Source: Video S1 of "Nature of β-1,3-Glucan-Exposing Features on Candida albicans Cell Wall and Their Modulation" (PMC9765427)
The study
The authors examine where the immune-stimulating polysaccharide β-1,3-glucan is exposed on the surface of the fungus Candida albicans, how growth with lactate and several fungal regulators affect this, and how macrophages interact with the fungal surface.

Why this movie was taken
It is one example from live imaging of C. albicans SC5314 (wild type) mixed with mouse bone marrow-derived macrophages (BMDMs) at 1 macrophage to 3 yeast. The yeast were grown in glucose with or without lactate; which applies here is not stated. Imaging is label-free differential interference contrast (DIC, grey); the yeast were deliberately left unstained, so β-1,3-glucan is not visible. Single panel. The methods give one image per 5 s for 60 min; no clock is printed, and the caption's "120-s" may be playback length. The file repeats frames (about 464 distinct of 3710). Axis arrows at lower left are marked 4.00 µm.

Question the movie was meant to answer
Where on the fungal cell does a macrophage first attach, if it does, and what happens to that cell afterwards?

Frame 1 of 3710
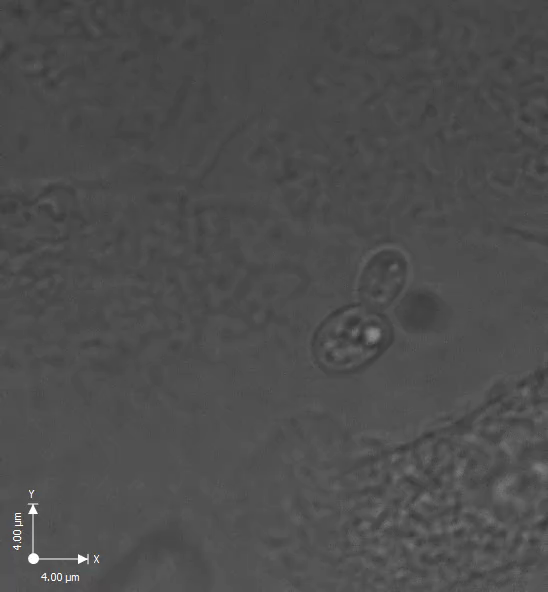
A budding *Candida albicans* yeast lies among mouse macrophages, which find fungi through surface receptors and engulf them by pushing out actin-driven membrane. The yeast hides most of its inner β-1,3-glucan under an outer coat of mannoproteins. Other work shows that glucan is exposed locally, often at bud scars and the mother-bud junction, where the macrophage receptor Dectin-1 can bind it. The experiment asks whether a macrophage first grips such a site. Glucan is unstained, so only the position of contact can be read here, not the molecule involved.

At the start, the mother, about 5-6 µm long, carries a large daughter joined at a narrow neck, so the pair is late in budding or divided but not yet separated. Both have smooth, intact outlines; the mother's refractile granules and compartments are probably lipid droplets and vacuoles. A macrophage with densely granular cytoplasm lies several micrometres from the mother, with clear medium between its defined edge and the yeast. Fainter mottled texture on the daughter's side and beyond the mother's far flank probably belongs to thinly spread macrophages, whose margins are hard to trace. No attachment is evident yet. The blurred round body beside the neck is out of focus and cannot be identified.

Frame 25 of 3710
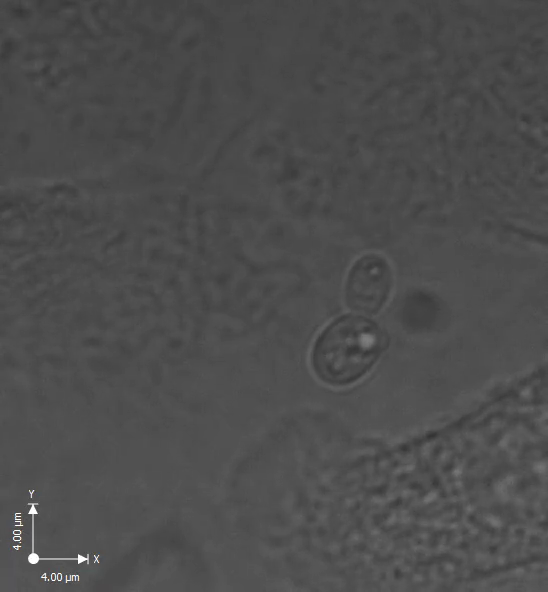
The budding pair is still unattached and is jostled as one rigid unit, since mother and daughter swing about 10° together while the neck stays intact. *Candida* yeast has no motility of its own, so Brownian motion or flow in the medium probably moves it; a pull from an unseen thin macrophage process can't be excluded. The shift is about 1 µm over what should be 15-20 s, and the pair also tilts slightly through focus, so the changed look of the mother's granules need not mean they moved within the cell.

The granular macrophage's thick edge barely advances, but a thin curved sheet, probably an actin-supported lamella, now shows more clearly in front of it. Its margin lies roughly 2 µm from the mother's pole opposite the neck, closer than the thick edge described earlier. The yeast's drift accounts for most of the narrowing, so this isn't evidence of directed reaching. A small bump on the mother's side near the neck could be a bud scar or a nascent bud.

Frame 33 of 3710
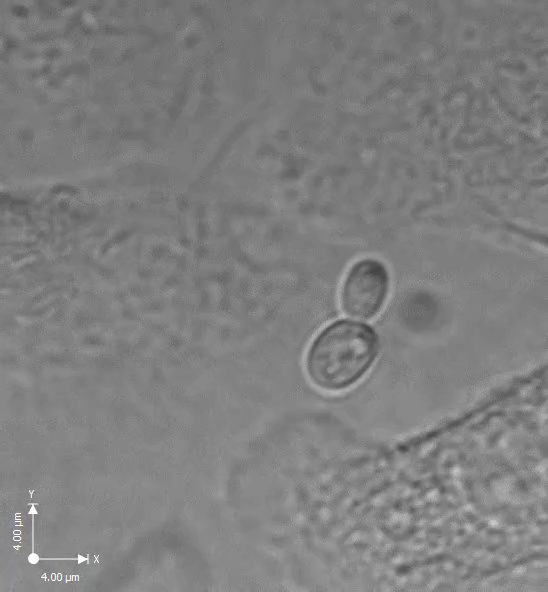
The yeast pair is still free and keeps jittering, now in a way that favours random motion over a pull. Its axis swings about 5° toward upright and then back within what should be 5-10 s, while the mother ends only about 0.5 µm from where it was. A macrophage process hauling on the pair would more likely move it steadily in one direction, although a loose, unseen tether remains possible. The neck holds throughout, so mother and daughter still move as one body.

The pair probably also rolls or tilts: the daughter's bright granule and the small bump on the mother's side drop out of view. A nascent bud would not be lost this quickly, but a bud or scar could have turned out of profile, so the bump remains unidentified.

The macrophage's thick edge and thin lamella hold their positions, with roughly 2 µm of medium still separating the lamella from the mother. The overall brightening is an illumination change, so the macrophage's crisper texture does not show activation.

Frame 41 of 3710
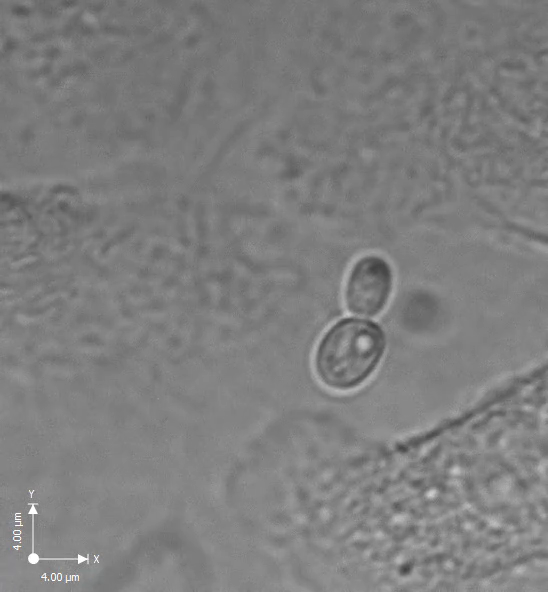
The yeast pair is still free. Over what is probably a single 5 s step, the mother drifts about 0.5 µm sideways and the pair's axis swings a few degrees back toward upright. This is the same small wander as before, and roughly 2 µm of medium still separates the lamella from the mother's far pole. The neck holds and both outlines stay smooth.

Inside the mother, a blurred bright patch near the neck now shows as one round, refractile body with a dark rim. It is probably a lipid droplet or a granule inside a vacuole. It may have moved within the cell, but a small roll or tilt bringing it into focus would look the same, so this is not evidence of growth or a stress response.

The macrophage's edge and its brightest granules keep their places. It is neither extending toward the yeast nor visibly reorganising on this short timescale, and there is still no first contact site to map.

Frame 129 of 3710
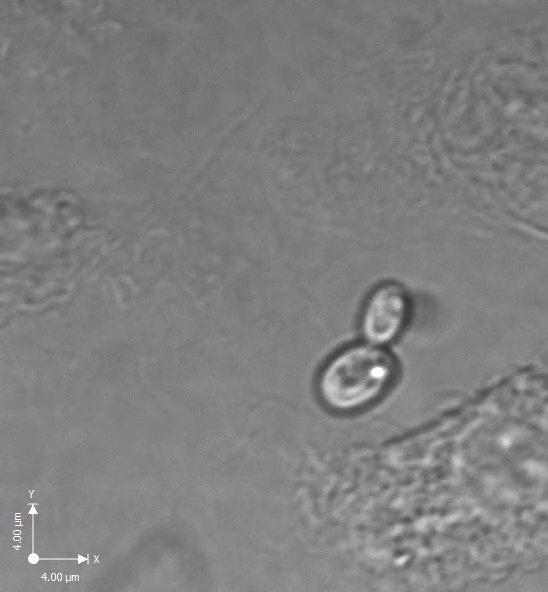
The budding pair is now drifting toward the granular macrophage, still with no visible grip. Over roughly 55 s mother and daughter both travel about 2 µm, narrowing the gap to the macrophage's thick edge from about 5 to 3 µm while that edge stays nearly in place. The drift is more one-directional than before, but free diffusion could carry a body this size that far in a minute. Flow or an unseen tether also remains possible.

The mother's long axis turns more than the line joining the two cells, probably because the pair rolls, though slight flexing at the neck can't be excluded. The neck holds.

Partway through, the focus shifts across the whole field, so the yeast's brighter interior and glossy granule don't signal a change in its wall or metabolism. The lamella also fades from view then. The mother's far pole now reaches about where its margin last lay, so the earlier 2 µm clearance no longer holds, and contact there can't be judged.

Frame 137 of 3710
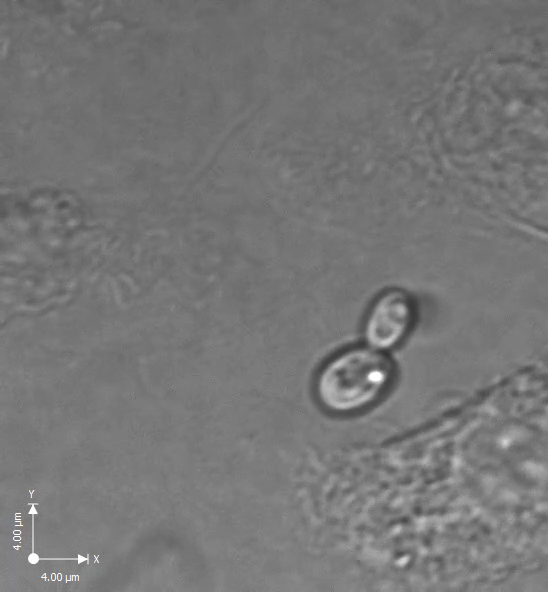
The budding pair is still free, and its approach to the granular macrophage has nearly paused. Over what is probably one 5 s step, the mother shifts only about 0.3 µm and roughly 3 µm still separates it from the macrophage's thick edge. The daughter moves farther, about 0.6 µm, because the line joining the cells leans about 6° more toward that macrophage. The mother's bright granule keeps nearly the same place relative to its outline, so rigid rotation of the joined pair explains this better than growth or bending at the neck.

A step this small fits Brownian jitter with perhaps some flow, and doesn't show a pull. The macrophage's edge stays in place, with no new protrusion or cup visible. A faint arc just ahead of the edge, probably a low membrane fold, is also unchanged. Thin membrane beneath the mother's far pole still can't be ruled out, so no first attachment site can be assigned.

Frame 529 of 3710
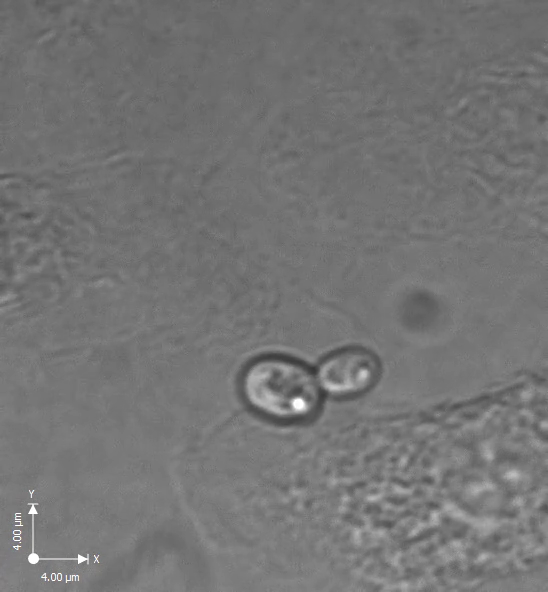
The granular macrophage is still spreading, and its thin lamella meets the mother's outline at the pole away from the neck, making this the first candidate contact site. The overlap is already there about 25 s into this stretch, when a brief focus change brings the lamella into view with its margin touching that pole. Over the full 4 min or so the lamella reaches roughly 2-3 µm farther sideways, and the edge facing the daughter flattens and shifts up to 2 µm outward, as expected for actin-driven spreading. No cup or raised collar has formed, so membrane could be passing beneath the yeast without adhesion.

In the last half minute a second faint border, probably of the thin macrophage on the opposite side, also runs up to the daughter's outer flank. The pair may therefore lie between two macrophages that both reach it.

The mother moves about 5 µm along the granular macrophage's front rather than into it, so the earlier approach did not become capture. Her travel slows before she steps back about 1 µm. The pair swings about 45° overall, overshoots, then swings partly back, with mother and daughter turning together at an intact neck. This could reflect a loose tether, but it also fits Brownian motion or changing flow.

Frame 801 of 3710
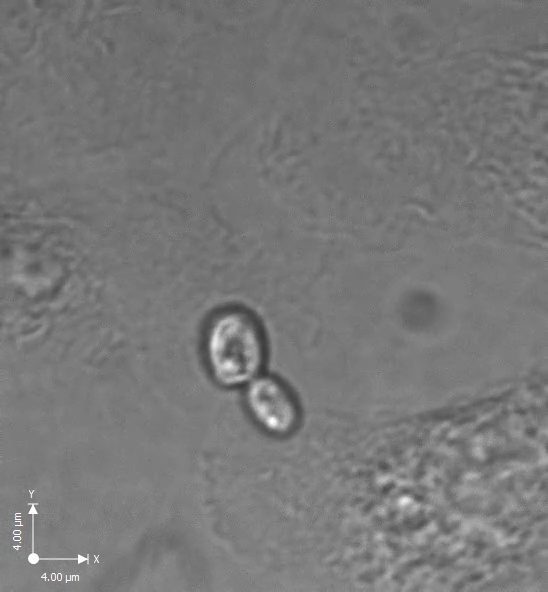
The budding pair turns end-on to the granular macrophage without visible capture, and the mother's far pole no longer meets the lamella. Over roughly 3 min the joined cells swing about 70°, mostly in a faster middle phase, and the mother shifts 4-5 µm away from the granular macrophage, probably over the edge of the thin one. The thin macrophage's faint border stays roughly where it was while the daughter swings clear of it, so that touch did not hold either. No point on either cell stays put as a pivot, so the far-pole overlap noted earlier was probably passing membrane or a weak touch, not firm attachment. The daughter's outer pole now lies against or over the granular macrophage's lamella border, a new candidate contact, but no cup surrounds it.

A pointed shoulder beside the neck comes into profile on the mother, then looks like a flat, bright-rimmed facet as the pair turns. This favours a bud-scar rim over a new bud, although a roll makes its shape uncertain.

The granular macrophage's lateral margin draws back about 2 µm, so spreading has locally reversed there, probably through actin-driven remodelling. This retraction could tug on the yeast, but drift or flow explains the motion equally well.

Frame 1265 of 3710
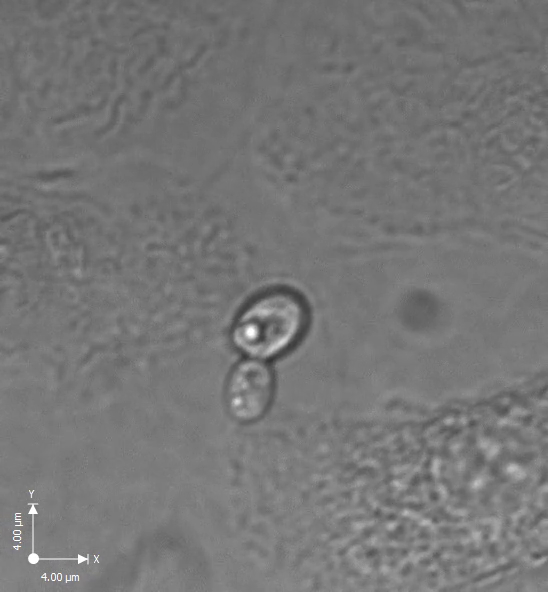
The yeast pair is still free to rotate over roughly 5 min, so the daughter-pole contact suggested earlier did not anchor it. The pair first rocks, then swings about 60° so the daughter points clear of the granular macrophage, and finally turns back more than 100°. Its outer pole ends beside the lamella's faint border again, but with no cup. Reversals this large favour Brownian motion or flow over a steady pull, though a slack tether remains possible. The mother also looks foreshortened midway, so tilt and roll probably account for the changing angle at the neck and the reappearing bright granule.

The thin macrophage on the opposite side spreads toward the mother. From about the second minute its mottled cytoplasm fills the ground beside her flank near the neck and stays there, while the granular macrophage's texture and the clear medium keep the same contrast, so a focus change alone does not explain it. Meanwhile the thin macrophage's thick central part rears up for a minute or so as a dark-rimmed, refractile fold and then flattens, probably a large ruffle. Wavy ridges, probably membrane folds, appear in a neighbouring macrophage. Adhesion isn't yet shown.

The granular macrophage's lateral lamella draws back roughly another 2 µm while its thick edge stays nearly in place.

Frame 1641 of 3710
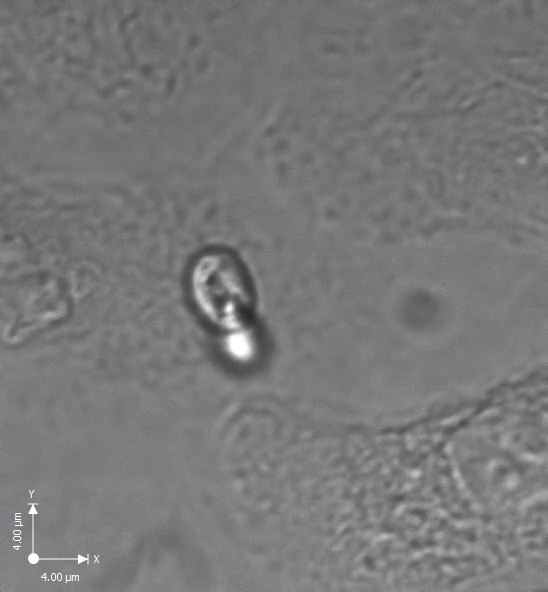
The thin macrophage may now have gripped the mother near the neck, which would be the first contact followed by a displacement toward the cell. Over about 4 min, the pair first swings until the daughter points toward that macrophage, then swings back. It next holds almost still for over a minute, unlike its earlier tumbling. Fine ridges, probably membrane folds, reach toward the mother's near-neck shoulder, where a tiny projection appears and persists through this still period. It could be a macrophage process or the suspected bud-scar rim in profile. It sits right beside the mother's bright granule, which marks that shoulder.

In only the last 20-25 s, the mother moves about 4 µm toward the thin macrophage and the daughter tips strongly out of focus, its brightness being optical. Traction through a near-neck tether would explain this, but flow remains possible, and no cup is visible.

The thin macrophage also forms a bright-edged fold farther back, probably an actin ruffle. The granular macrophage's edge barely advances, and the daughter's pole has left its lamella, further weakening that contact.

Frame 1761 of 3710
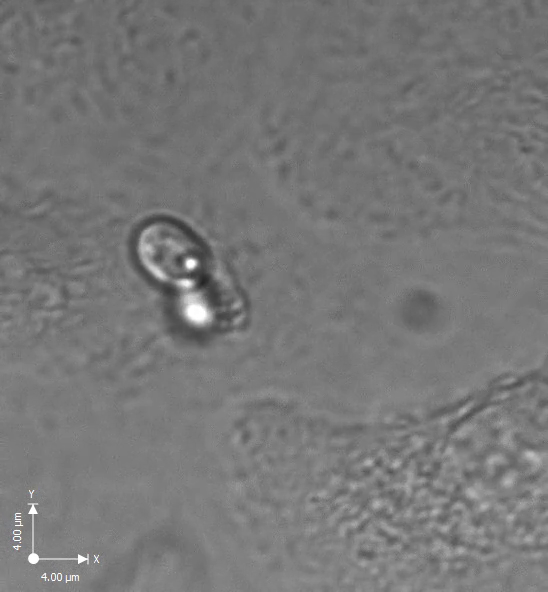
A macrophage now pushes a small lobe of membrane against the yeast pair beside the mother-bud neck, strengthening the near-neck grip suspected earlier. Over about 75 s, the lobe emerges there, grows to roughly 2 µm with a wrinkled interior and curved edge, then extends as a thin sheet along the mother's neck-side flank. Walled yeast could not form such a sheet this fast, so it is probably an actin-driven ruffle or early phagocytic cup, most likely from the thin macrophage beneath.

The lobe's outer end stays nearly fixed while the mother swings more than 60° and moves about 5 µm toward that macrophage. Late in the swing, the daughter moves under 1 µm while the mother moves about 3 µm, so the pair now pivots near the neck, unlike its earlier free tumbling. Traction or passive rotation around an attachment could explain this. The daughter remains out of focus, and engulfment isn't visible. The thin macrophage's earlier fold flattens, as transient ruffles do.

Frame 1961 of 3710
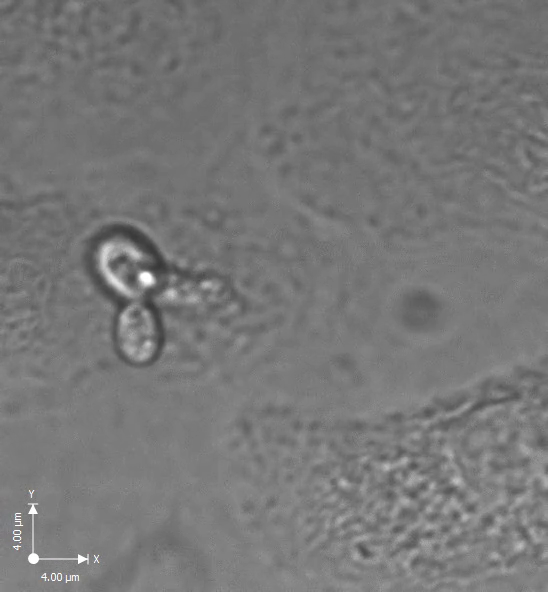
The macrophage now seems to hold the mother by the shoulder beside the neck. As the pair shifts about 3 µm toward the thin macrophage in roughly the first 40 s, the lobe's wrinkled outer end stays behind, and the membrane between becomes a narrow strand. The daughter swings clear of the lobe, so the persistent contact is with the mother's wall, close to the suspected bud scar. That suits local glucan exposure, but the ligand remains unseen.

For the next 80 s or so, the mother wanders only about 0.5 µm, unlike her earlier tumbling, while the daughter makes small swings. The strand thickens into a ruffled process about 6 µm long, probably through actin-driven folding and added membrane; its irregular form argues against a germ tube. The pair isn't reeled in along it, and no cup encloses either cell, so this looks like tethering rather than uptake. The daughter returns to focus with a smooth outline and intact neck, confirming her brightness was optical.

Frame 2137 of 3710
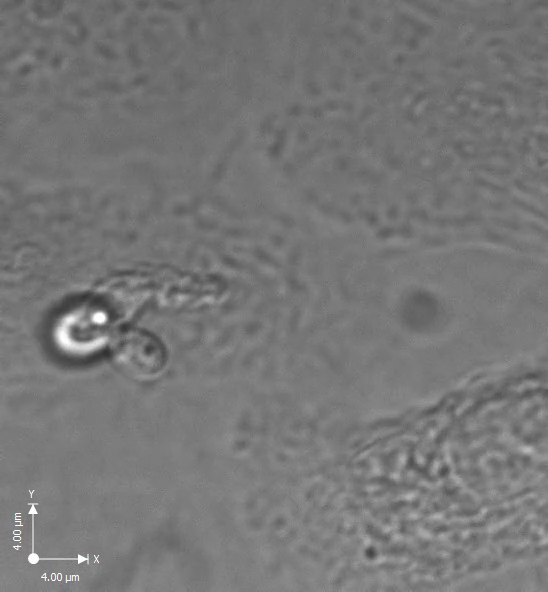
The macrophage keeps hold of the mother beside the neck while moving her or letting her swing, so this now looks like a true tether. Over roughly 110 s, the mother travels about 6 µm in a steady, one-way arc and the pair turns nearly 60°, while the daughter shifts only about 1.5 µm. The mother's bright granule turns with the pair, and the process stays joined to the wall near it, so the same shoulder remains attached. Free tumbling is unlikely to preserve that contact.

The process's outer end moves little, so it lengthens from about 6 to 10 µm. It also broadens and divides near the yeast into one ruffled edge along the mother's flank and a thin strand to the neck. The mother is moving away from the outer end, so this isn't reeling in. Cortical flow or traction in the thin macrophage beneath could carry her, though medium flow could stretch the tether too. The mother looks rounder and thicker-rimmed, probably because she tips, and no cup encloses either cell.

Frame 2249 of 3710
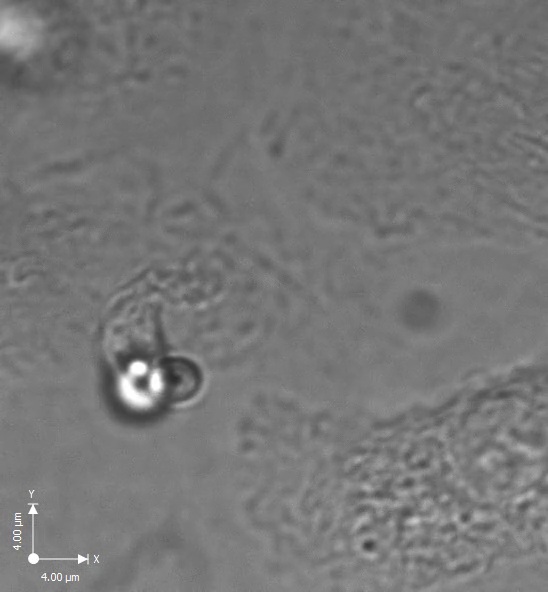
The macrophage keeps its grip while widening the tether into a membrane sheet, so contact spreads beyond the neck shoulder. Over roughly 70 s, the ruffled edge and thin strand separate until about 4 µm of textured membrane lies between them. They now look like two margins of one sheet or funnel, rather than the divided process described before. One margin still meets the neck, and the other runs toward the mother's outer flank. Actin-driven spreading on newly engaged receptors could do this and might begin a phagocytic cup, but neither yeast cell is visibly enclosed.

The mother travels nearly 6 µm at a steady pace, arcing about 30° around the process's nearly fixed outer end. The pair turns by a similar amount in the same direction, and her granule keeps facing the membrane, which strengthens the case for a fixed attachment. Macrophage traction or flow swinging a tethered load would both fit. The cells' closer spacing and the mother's second bright spot probably reflect tilt, not neck shortening or internal change.

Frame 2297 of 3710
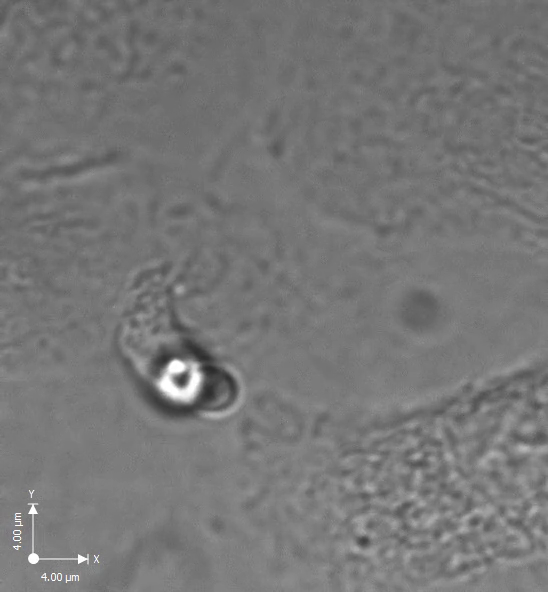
The macrophage's tether shortens and stays attached to the mother, so the grip now looks like a contracting funnel of membrane. Over roughly 30 s, the curled, wrinkled outer end gathers in, and the process shrinks from about 11-12 to 7 µm along its curve, leaving a small bright bead where the curl collapsed. Actomyosin contraction or release of the outer end from its anchorage could do this; passive refolding is also possible.

The mother moves about 3 µm, fastest midway and then slowing, and the pair turns about 20° with the neck intact. The sheet's side margin moves with her, so the description of a swing around a nearly fixed outer end no longer fits. The pair moves toward the granular macrophage's lamella rather than along the tether, so she isn't being reeled in, and flow may contribute.

One margin hugs the mother's outer flank while the other thickens across the neck toward the daughter. This could be an early cup, but both cells' far sides look uncovered. A neighbouring thin macrophage's fold sharpens, probably as a ruffle.

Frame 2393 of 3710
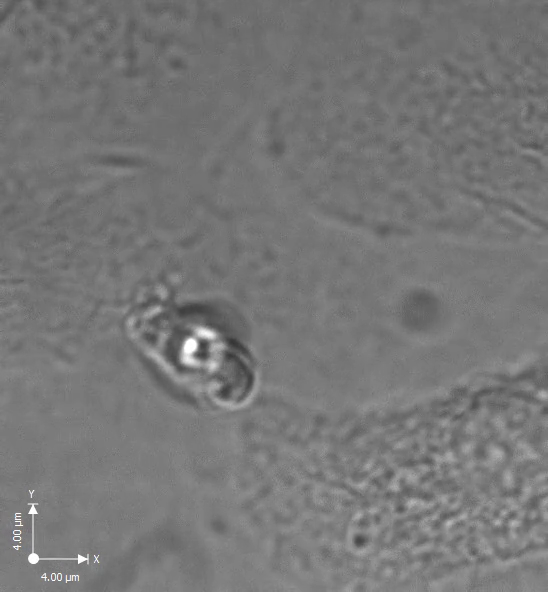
The macrophage now appears to reel the yeast in, drawing the mother toward the gathering base of the tether, unlike the sideways travel seen before. Over about 60 s she moves roughly 2.5 µm toward it, mostly in the first half, while the exposed process shortens from about 7 to 4 µm. Its outer end also moves inward and crumples into small beads or folds. This fits actomyosin contraction with membrane drawn in or spread over the yeast, though the mother tipping flatter could hide part of the process.

One membrane margin hugs the mother's flank almost to the daughter, and curved lines appear across the neck. Late on, a faint arc also bulges beyond her opposite flank. This strengthens the case for a phagocytic cup advancing from the neck shoulder, but the arc could be her own tilted outline, so closure isn't shown.

Fine lines around the tether's base may be traction folds in the thin macrophage, whose distant ruffle shrinks. The granular macrophage's faint lamella now reaches close to the daughter, without clear attachment.

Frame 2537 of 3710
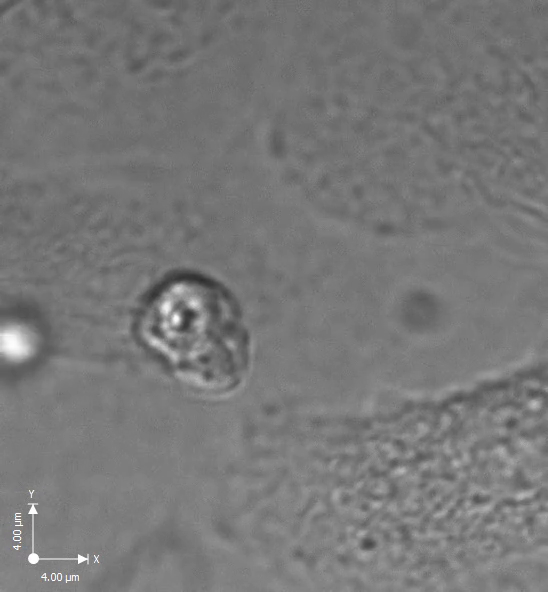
The macrophage appears to finish hauling the yeast in and folds the tether into a coat around both cells, the strongest sign yet of engulfment. Over roughly 90 s the mother moves 2-3 µm toward the tether's base, while the 4 µm exposed process collapses into a forked tip, then a pointed corner, and finally a smooth rim. The beads at its end vanish on the way. The base barely moves, so the shortening comes largely from the yeast being drawn onto it, as actomyosin contraction would do.

Meanwhile the faint arc beyond the mother's opposite flank widens and sharpens until its outline joins one running around the daughter. The joined contour is about 7-8 µm across at the mother, well beyond her own width of about 4.5 µm seen end-on, so it is probably macrophage membrane standing off the wall rather than a halo. A cup that has spread from the neck shoulder over both cells fits best. Overlap in projection could still hide an open lip, so a sealed phagosome isn't shown.

Fine lines fan from the base into the thin macrophage while the tip collapses, then fade, which suits tension folds relaxing. A blurred bright body arriving beside the thin macrophage may be another yeast above focus.

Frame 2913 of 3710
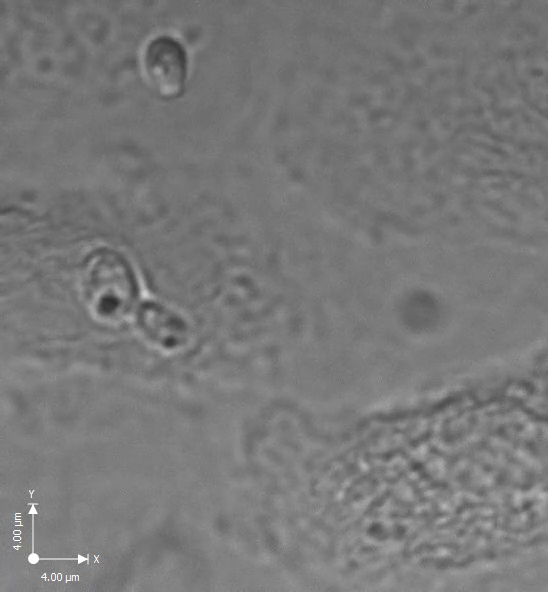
The thin macrophage has now probably engulfed both yeast cells and is carrying them inward. Over roughly 4 min, the mother tips from end-on to lying flat and moves about 6 µm toward the cell body, at just over 1 µm/min at first and nearer 2 µm/min later.

The membrane coat closes down in two steps. It draws in around the mother within the first minute or so, but a second outline stays 1.5-2 µm outside the daughter's far wall for more than 2 min, like a loose cup or roomy phagosome. That outer edge then becomes ragged and flattens away, leaving only a thin rim close to the daughter. A halo would follow the wall evenly, so this one-sided gap is probably real membrane. As it flattens, the macrophage's mottled cytoplasm spreads several micrometres beyond the pair. Forward spreading with inward-moving cargo fits actin-driven engulfment followed by phagosome transport, although retrograde flow could carry yeast still on the surface.

The previous note's blurred body settles into focus as a free yeast, comes within a few micrometres of the mother, then tumbles away uncaptured. It keeps a strong halo while the pair's outlines become faint, as expected inside cytoplasm, though focus may contribute. A bright fringe along the mother's flank also bridges the notch beside the intact neck. It could be membrane or overlapping halos, so sealing can't be confirmed.

